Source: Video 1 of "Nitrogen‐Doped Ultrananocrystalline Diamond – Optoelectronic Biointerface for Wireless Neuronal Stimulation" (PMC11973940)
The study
The authors grow a thin nitrogen-doped diamond film on silicon, which produces a capacitive photocurrent when lit in physiological medium, and test it as a wireless stimulator of explanted retinas from 3-month-old RCS rats, which have inherited retinal degeneration.

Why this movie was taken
It is one of four recordings comparing light protocols. A retina lies on the device, retinal ganglion cells facing up, loaded with the calcium dye OGB-1 (green, brighter when calcium rises). It appears to be the protocol with single 500 ms pulses of 595 nm light at 1.1 mW/mm², the lower of two intensities, given 12 times, 5 s apart; the caption does not state the protocol. The light comes from an optical fibre about 350 µm to the side of the field. Single panel, confocal, 40× objective, field 159 × 159 µm, acquired at 7.8 Hz; no clock or scale bar is visible in the supplied frames. About half of the 600 frames are repeats, so exact timing is unsure.

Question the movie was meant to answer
Does calcium in the ganglion cells change when the device is lit with this protocol, and if so, in which cells and when?

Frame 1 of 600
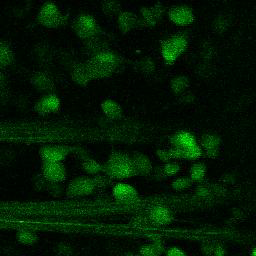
The ganglion cell layer of a degenerate retina is seen here with its output wiring: dye-filled cell bodies, about 8 to 18 µm across, lie among parallel axon bundles of the nerve fibre layer. Most are probably ganglion cells, though displaced amacrine cells share this layer, and the smaller somata could be either.

In a healthy retina, photoreceptors drive bipolar cells, which drive ganglion cells to send spikes along these axons to the brain. In RCS rats, the pigment epithelium cannot clear shed outer segments because of a *Mertk* defect, so most photoreceptors are lost by about three months, while many inner neurons survive. The diamond film is meant to replace the missing input. Its photocurrent could depolarise ganglion cells directly, or through surviving bipolar cells, since the ganglion cells face away from the device. Spiking would open voltage-gated calcium channels, and OGB-1 would brighten in the soma.

The somata are rounded, retain dye and stand out from dark surroundings, consistent with intact membranes. Their unequal brightness cannot be read as unequal activity, because OGB-1 intensity also depends on dye loading and focal depth. This frame therefore provides only a provisional reference; spontaneous firing or a pulse already under way cannot be excluded.

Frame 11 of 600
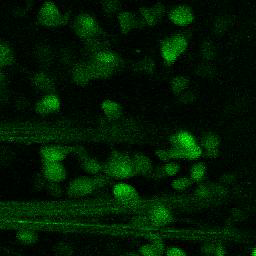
The ganglion cell layer stays at a steady calcium level over this short stretch, a little over a second. No soma brightens beyond the grain that varies between successive images, whether it is one of the large cells or one of the small ones clustered between the axon bundles, and the bundles hold steady too. OGB-1 binds calcium with high affinity and follows a burst of spikes within tens of milliseconds, while somatic calcium usually takes a second or more to clear, so a strong burst in any well-loaded cell here should have stood out. One or two spikes could still be hidden in the noise.

The steady signal makes this a more useful baseline than a single image, and makes a strong response already under way in frame 1 less likely, since its decay should have shown. It does not show that the device failed. The dark tissue between the cells keeps one level too, and stray stimulus light would probably lift it across the whole field, so most likely no pulse fell in this interval.

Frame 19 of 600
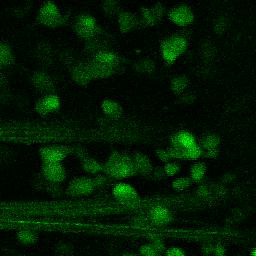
The ganglion cell layer remains at rest in calcium terms: no soma, large or small, shows a rise that outlasts the frame-to-frame grain, and the axon bundles are equally steady. The slight flicker in the brighter cells beside the lower bundle comes and goes between neighbouring images, unlike a spike-driven transient, which should jump up and then decay over several images.

A flat signal need not mean silent cells. In other recordings from degenerate retinas, including RCS rats, ganglion cells often fire spontaneously at raised rates. Steady firing would hold somatic calcium at a plateau, and OGB-1 reports such a plateau as constant brightness, so what these frames argue against is strong, synchronised bursting. The quiet stretch so far is probably shorter than the 5 s gap between pulses, so it could lie wholly before or between stimuli and still says nothing about whether the device works.

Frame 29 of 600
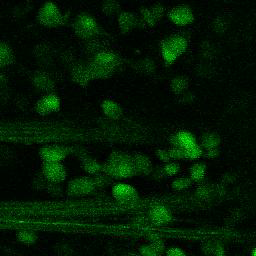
The ganglion cell layer is still holding its resting calcium. The brightest soma above the lower axon bundle, the paired cells to its right and the small somata beneath them keep their levels, varying only with the grain, and no cell shows a step followed by decay.

A steady level is actively maintained: membrane pumps and sodium-calcium exchange, with uptake into the endoplasmic reticulum, probably balance the calcium leaking or spiking in. The lack of a slow climb argues against acute calcium overload from explant damage in these cells, though only over a few seconds.

The scanning laser also reaches this tissue and may reach the diamond film. If it drives any photocurrent, that drive is not producing visible calcium transients or a progressive rise, although a constant effect already present in frame 1 would be hidden in the baseline. The interval cannot yet be tied to a pulse.

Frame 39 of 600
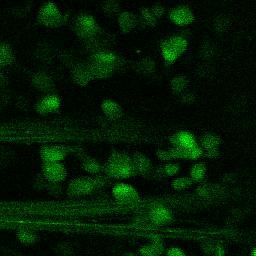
The ganglion cell layer remains at its resting calcium level, with no somatic transient. The brightest soma above the lower axon bundle, its neighbour partly over that bundle and the small cells nearby vary only within the frame-to-frame grain, and the axon bundles show no lasting rise.

A capacitive photocurrent flows mainly as brief, opposite surges when light switches on and off, so an effective pulse should produce a calcium rise locked to one edge or the other, probably shared by several cells. None appears here. The dark tissue between the cells also stays at one level, with none of the field-wide step that stray stimulus light would probably add, so the simplest reading is that no pulse has been delivered yet.

The first five seconds, the time this stretch completes, therefore serve as a true pre-stimulus baseline and say nothing about whether the device works. They do show that strong, synchronous bursting is not the resting state of these cells.

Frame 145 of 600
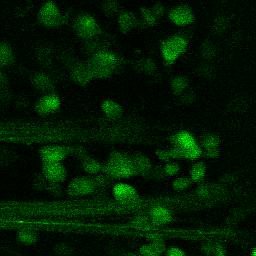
The ganglion cell layer now answers light. Three times, at about 5, 10 and 15 s, the tissue background steps up for roughly half a second, probably stray stimulus light, and each time the bright soma above the lower axon bundle brightens by about 18%. Its OGB-1 signal peaks within the first quarter second and is already falling before the light ends, then clears over a second or more. A brief surge of drive at light onset would do this: spikes open voltage-gated calcium channels, then pumps and exchangers restore the soma, as expected if the photocurrent is capacitive.

Two dim somata beyond the upper bundle respond at the same moments. A pale soma touching the larger cell above the bright one shows its most consistent rise, 8 to 10%, only after the light goes off, perhaps driven by the reversed surge, by an OFF pathway or by rebound. The larger cell and the axon bundles stay nearly flat, so recruitment is selective.

The dim soma among the lower axons behaves differently. It jumps by nearly 40% near frame 140, more than two seconds after the third pulse, and is still about a fifth above baseline at frame 145. A fast rise with a decay of about 1.5 s, without field movement, fits a spontaneous burst.

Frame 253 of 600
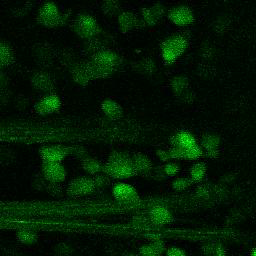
The ganglion cell layer keeps following the light. At about 20, 25 and 30 s the background marks a half-second pulse, and the bright soma above the lower axon bundle brightens by 15 to 17% each time, close to its earlier responses. Its calcium falls back almost to its pre-pulse level before the next pulse, so clearance nearly keeps pace with entry and the cell does not tire visibly at one pulse every five seconds.

The other responders differ in reliability. The fainter of the two somata beyond the upper bundle rises at all three pulses, whereas the other fails at the first and answers the next two. That all-or-little behaviour suggests a cell driven close to its spike threshold. The pale soma beside the larger cell again rises mainly after light-off, though by only 4 to 7%.

The dim soma among the lower axons has cleared its load from frame 145 and does not respond to any of these pulses, which favours a spontaneous origin for its event near frame 140. Most other somata, and the axon bundles, show no measurable change, and all keep dye and outline.

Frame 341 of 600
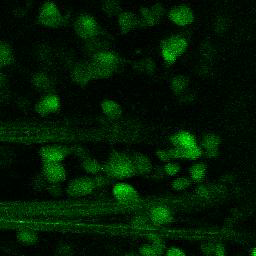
The ganglion cell layer answers two more pulses, at about 35 and 40 s, and also shows activity of its own. The bright soma above the lower axon bundle brightens by 14 to 16% at each, and the pale soma beside the larger cell again rises after the light goes off. Of the two dim somata beyond the upper bundle, the fainter responds both times and the other clearly only once, so the second cell still behaves as if the drive hovers near its threshold.

The dim soma among the lower axons fires again, near frame 325: it jumps by about 30% and decays over roughly 1.2 s, the same shape as its event near frame 140. This comes more than a second after the light went off, a different delay from the first, and neither pulse itself moves this cell. Two similar events unrelated to the pulses make spontaneous bursting much likelier than an image disturbance.

The axon bundles show no measurable change. In other retinal stimulation work, current can excite passing axons, and spikes then travel backward into their somata, so activation through the axon remains possible for the responders. The bundles' steadiness is weak evidence against it, since calcium entry per spike in such axons is probably small.

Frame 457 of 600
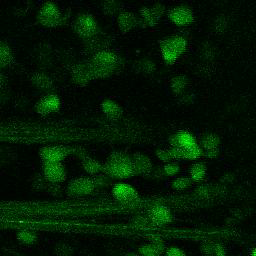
The ganglion cell layer responds to three further pulses, at about 45, 50 and 55 s, and the last draws in extra cells. The bright soma above the lower axon bundle brightens by 15 to 19% each time; its fuller look near frame 429 is one of these responses, followed by a decay of more than a second. Both dim somata beyond the upper bundle respond to all three pulses.

Recruitment grows at the pulse near frame 429. A small soma in the cluster between the bundles, flat at every earlier pulse, jumps by more than 20% and fades over about a second, and a few faint somata elsewhere rise weakly with it. The pale soma beside the larger cell, until now answering mostly after light-off, also rises at light-on to this pulse and the one before. These cells probably sit just below threshold, so slightly stronger coupling or a chance depolarised moment can tip them into firing.

The dim soma among the lower axons stays at rest through all three pulses, in keeping with its independent bursts. The drive at this protocol therefore looks sufficient for a few sensitive cells and marginal for others, rather than absent.

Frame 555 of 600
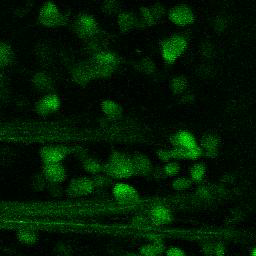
The ganglion cell layer gives one last response, at about 60 s, and then falls quiet. The bright soma above the lower axon bundle brightens by about 16% near frame 468, and the two dim somata beyond the upper bundle rise with it, one strongly and one weakly. The pale soma beside the larger cell again rises after light-off. The small soma recruited by the previous pulse does not respond, so its firing then was a near-threshold event rather than a lasting change in excitability.

No further background step comes five or ten seconds later, so the train has ended at the twelve pulses of the protocol, and no cell answers at those moments. The halt in both together strengthens the case that the stimulus drives these transients and that the responders do not carry an internal five-second rhythm.

The bright soma recovers with a time constant of about 1.7 s, as pumps and exchangers clear the load, and settles about 3% above its starting level. That small residue could be slow calcium recovery or slight focal drift. No soma shows a lasting dip, so a marked inhibitory after-effect is not seen, though a short pause in firing could be hidden.

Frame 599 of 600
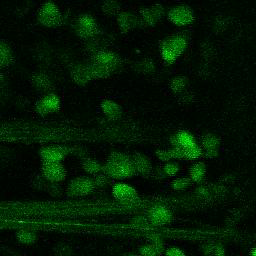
The ganglion cell layer ends the recording at rest, with no pulse and no transient in this last stretch. The bright soma above the lower axon bundle, which followed every pulse of the train, now varies only within the grain, as do the pale soma beside the larger cell, the dim somata beyond the upper bundle and the dim soma among the lower axons. More than ten seconds without light thus give a second quiet period, matching the one before the train, and between them all light-locked calcium rises are confined to the pulses.

For this protocol, calcium rises in a few cells and not in most. The likeliest reason is that the photocurrent spreads and weakens between the illuminated spot and this field, so only cells with low thresholds, favourable axon paths or strong surviving inputs reach spiking. Cells nearer the fibre could have responded unseen. Retained dye shows that membranes are largely intact, and the responders show that at least some cells can still fire, but the silent ones need a stronger stimulus to show whether they are below threshold or unable to respond.

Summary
This degenerate retina is largely deprived of photoreceptor input. The diamond film's photocurrent must therefore depolarise ganglion cells directly, or through surviving interneurons. Spikes would admit calcium, which OGB-1 reports, before pumps and exchangers clear it.

After about 5 s of quiet, the background steps up for half a second 12 times, from frame 41 to frame 468, about 39 frames or 5 s apart. This is probably stray stimulus light, so it marks each pulse. The bright soma above the lower axon bundle brightens by 14 to 19% at every pulse, starts to fall before the light ends and recovers over one to two seconds. Two dim somata beyond the upper bundle also respond, one always and one with near-failures. A pale soma beside the larger cell rises mainly after light-off. A small soma between the bundles joins only at the eleventh pulse. After the twelfth, all return to rest or close to it.

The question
Answered for this field: calcium rises with this protocol in a few cells, four clearly and perhaps two weakly, while most stay flat. Responses begin within about one or two frames of light-on in three of the four, and mainly at light-off in the fourth. Movement is negligible, and the rises outlast the light, so stray light does not explain them. The pulse length fits 500 ms. The stray-light step is about a quarter of that in another recording of this field, consistent with the lower intensity. The movie cannot prove that the film, rather than the light itself, drives the cells; light on bare silicon, or without a device, would test that.

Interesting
Neighbouring cells differ in both threshold and timing. The bright soma follows light-on, the pale soma mainly light-off, and the larger cell touching the pale one changes by no more than about 2%, which could be spill from its neighbours. A capacitive current reverses at light-off, so opposite surges could favour different cells; an OFF pathway or rebound after inhibition could do the same. I am confident of the timing, not the cause. Synaptic blockers and patch recording would separate these.

The bright soma shows no clear rundown. This does not separate direct from network activation: network responses are reported to fade at about 10 pulses per second [PMC9407683], far faster than one pulse per 5 s.

The dim soma among the lower axons bursts twice, near frames 140 and 325, at different delays after a pulse, and never with one. Spontaneous firing is the best reading, with fairly high confidence. In the recording with about four times more stray light, probably the higher intensity, this cell rises by about 14% after light-off and the small soma by about 11%, each at all 12 pulses. Their poor response here thus looks like weak drive rather than inability to fire. Electrical recording across a range of intensities would test this.

